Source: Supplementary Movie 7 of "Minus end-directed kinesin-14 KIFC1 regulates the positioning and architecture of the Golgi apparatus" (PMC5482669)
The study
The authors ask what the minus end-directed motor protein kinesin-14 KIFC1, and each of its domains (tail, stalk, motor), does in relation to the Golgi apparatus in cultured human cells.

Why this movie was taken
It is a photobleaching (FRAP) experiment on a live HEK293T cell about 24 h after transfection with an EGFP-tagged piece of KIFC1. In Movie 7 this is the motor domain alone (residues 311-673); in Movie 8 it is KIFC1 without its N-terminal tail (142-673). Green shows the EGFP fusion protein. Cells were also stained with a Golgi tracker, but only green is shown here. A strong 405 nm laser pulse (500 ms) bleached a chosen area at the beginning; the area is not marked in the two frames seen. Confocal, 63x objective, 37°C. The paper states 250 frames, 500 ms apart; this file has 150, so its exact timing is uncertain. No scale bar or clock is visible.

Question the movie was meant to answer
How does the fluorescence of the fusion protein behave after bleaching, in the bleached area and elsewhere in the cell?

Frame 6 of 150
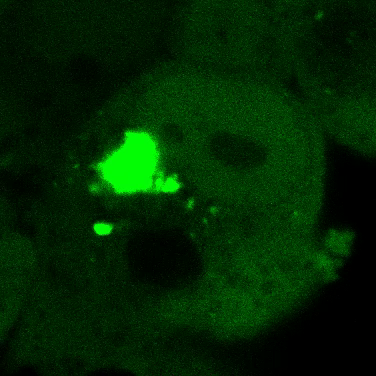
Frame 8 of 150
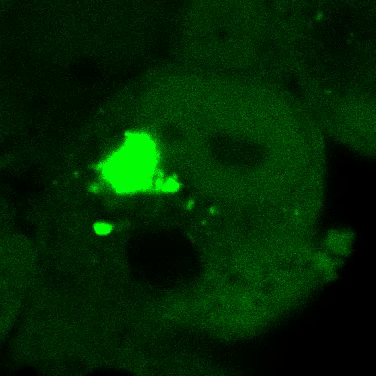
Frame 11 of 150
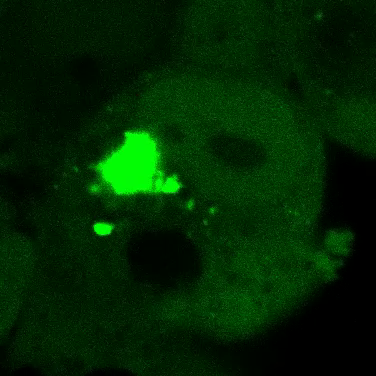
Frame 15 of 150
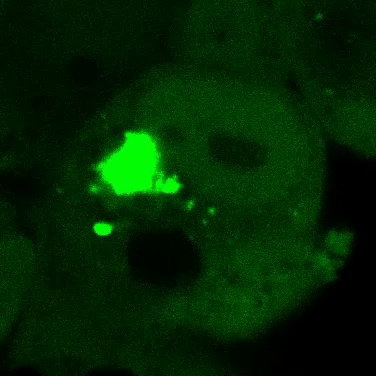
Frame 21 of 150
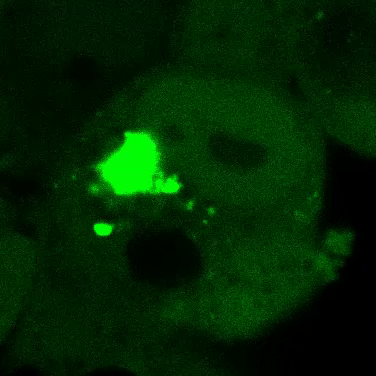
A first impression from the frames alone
A tail-less motor fragment forms a mass with no visible internal exchange, beside a freely mobile pool. Seen: the cut stays sharp from frame 6 to 150 while the cytoplasm redistributes within tens of frames. Known: a kinesin-14 motor domain without its stalk should be monomeric and bind microtubules transiently, so a solid mass is not the simple expectation. Inference: the mass may be a packed aggregate or aggresome, membrane-trapped protein, or motors held in a very slow-release state; lack of visible recovery alone does not show Golgi binding. Saturation hides partial loss in the unbleached half, and the construct is uncertain.

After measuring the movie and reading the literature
Motor-fragment clump does not refill after bleaching
In one cell, a hole bleached into a bright clump of a kinesin motor fragment beside the nucleus stays almost empty for about 75 seconds while dissolved copies in the cytoplasm even out within about 15-20 seconds; the paper itself shows and plots the unfilled hole.

No test here can name the cause of the immobility: there is no aggregate marker, EGFP-only FRAP, unclipped image or longer recording. What follows separates what is seen from what is inferred.

Seen, in 1 of 1 Motor cell: a bright mass of KIFC1 motor-domain EGFP sits beside the nucleus, and a 405 nm pulse removed a rectangular strip of it. The file is Movie 7, since its cell and its 150 frames match Fig. 5A and 5C. The high-intensity edge of the cut moves at most 1.5 pixels and then stands still; only dim haze creeps 5.4 pixels. The bright area is 2732 pixels early and 2734 late. The strip falls from a clipped 252 to 36-46 and regains 15-21 grey levels, at most about 7-10% of the loss. Every row rises by a similar factor, about 1.3, and then stops, with no front from the cut. That fits photoswitching of EGFP better than exchange, although one small satellite did not rise.

The surrounding cell is a positive control. Cytosol near the cut rises from 0.54 to 0.63 of its starting level while the far rim falls from 0.83 to 0.69, by frames 31-40; the nucleus stays near 0.93. So a mobile cytosolic pool surrounds a nearly immobile mass.

Movie 8 (delta-N) also keeps its cut, so an unfilled hole is seen in 2 of 2 bleached cells. But it speaks against complete immobility: after the same early 1.3-fold rise, rows near the cut keep gaining (row 138: 65, 83, 115) while distant rows hardly do. The paper's own curve climbs to about 70. 'No visible exchange' therefore holds for the Motor cell only.

None of this is new. The authors plotted the lack of recovery and wrote that neither construct showed dynamic behaviour. They call the masses aberrant Golgi vesicles because Golgi Tracker overlaps. The red signal vanishes in the same bleach box, so tracker bleaching and green bleed-through are not separated.

Inferred: an overexpression inclusion, about 50% likely. Such masses occur in a minority of cells, 20.7% for Motor and 11.0% for delta-N; the Stalk rate is not significant. Similar cases are known: Cav1-GFP aggresomes that overlap and disorganise the Golgi, cohesive aggresomes of truncated EB1, and synuclein aggregates over 80% immobile beside a mobile pool. Static membrane binding, slow-release microtubule binding and a dense gel remain possible. The finding is real, ordinary and already published.

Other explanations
1. The authors' reading: large aberrant Golgi-derived vesicles with statically bound motor. For: Golgi Tracker overlap, GM130 disruption. Against: solid fill with no lumen seen, though clipping could hide one; no test of bound against aggregated. About 30%.
2. Motor on bundled microtubules in a slow-release state. For: it is a microtubule-binding domain. Against: no filaments seen; a monomeric domain should turn over (established knowledge). About 8%.
3. A dense gel or condensate with slow mixing. For: Movie 8 gains slowly and near the cut. Against: Movie 7 reaches a plateau by about frame 30. About 12%.
4. Artefact. Clipping hides losses from the unbleached half but cannot make an unfilled hole. Fixation of the mass by the 405 nm pulse is not excluded, though cytosol kept mixing.
Small early rise: its uniform factor of about 1.3 in both movies fits EGFP photoswitching (a known FRAP artefact) better than spread from the cut. Against that: the cut side of the small satellite ball fell, 105 -> 84, and did not rise (steep edge, sensitive to drift). Cytosolic refilling alone is too small (+6 levels against +15 to +21). Out-of-focus light or limited exchange remain possible.

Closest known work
Nearest: PMC5482669 (source, opened): same cell, same non-recovery, read as static Golgi vesicles. Left over: only the unreported mixing of the soluble pool and the spatial pattern of the small gains, neither surprising.
PMC5144149 (opened in passages): overexpressed Cav1-GFP makes a perinuclear compartment that overlaps and disorganises giantin staining but is an aggresome; different protein, no FRAP passage returned.
PMC1090566 (opened in passages): truncated EB1-deltaN2-GFP makes cohesive aggresomes around the centrosome; different protein, no FRAP passage returned.
PMC3152574 (opened in passages): alpha-synuclein aggregates are more than 80% immobile, about 16% recover, free protein recovers quickly; same two-pool behaviour, different protein.
PMC4169462 (abstract opening only): photoswitching as a FRAP artefact.

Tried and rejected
Drift: rejected (0.4 px or less). Saturation as the cause of the empty hole: rejected, since the bleached zone is far below clipping; exact percentages and interior loss stay unmeasurable. Persistent high ratio at the lower right (0.87-0.89): probably an overlapping separate cell, because the ratio map has a sharp boundary there. Texture stability: only moderately informative, because static structured cytoplasm also gives 0.88. 'No exchange' as a rule for both constructs: rejected by Movie 8. Construct uncertainty: resolved by Fig. 5. Could not be run: unclipped FRAP, EGFP-only control, aggregate markers, longer follow-up.

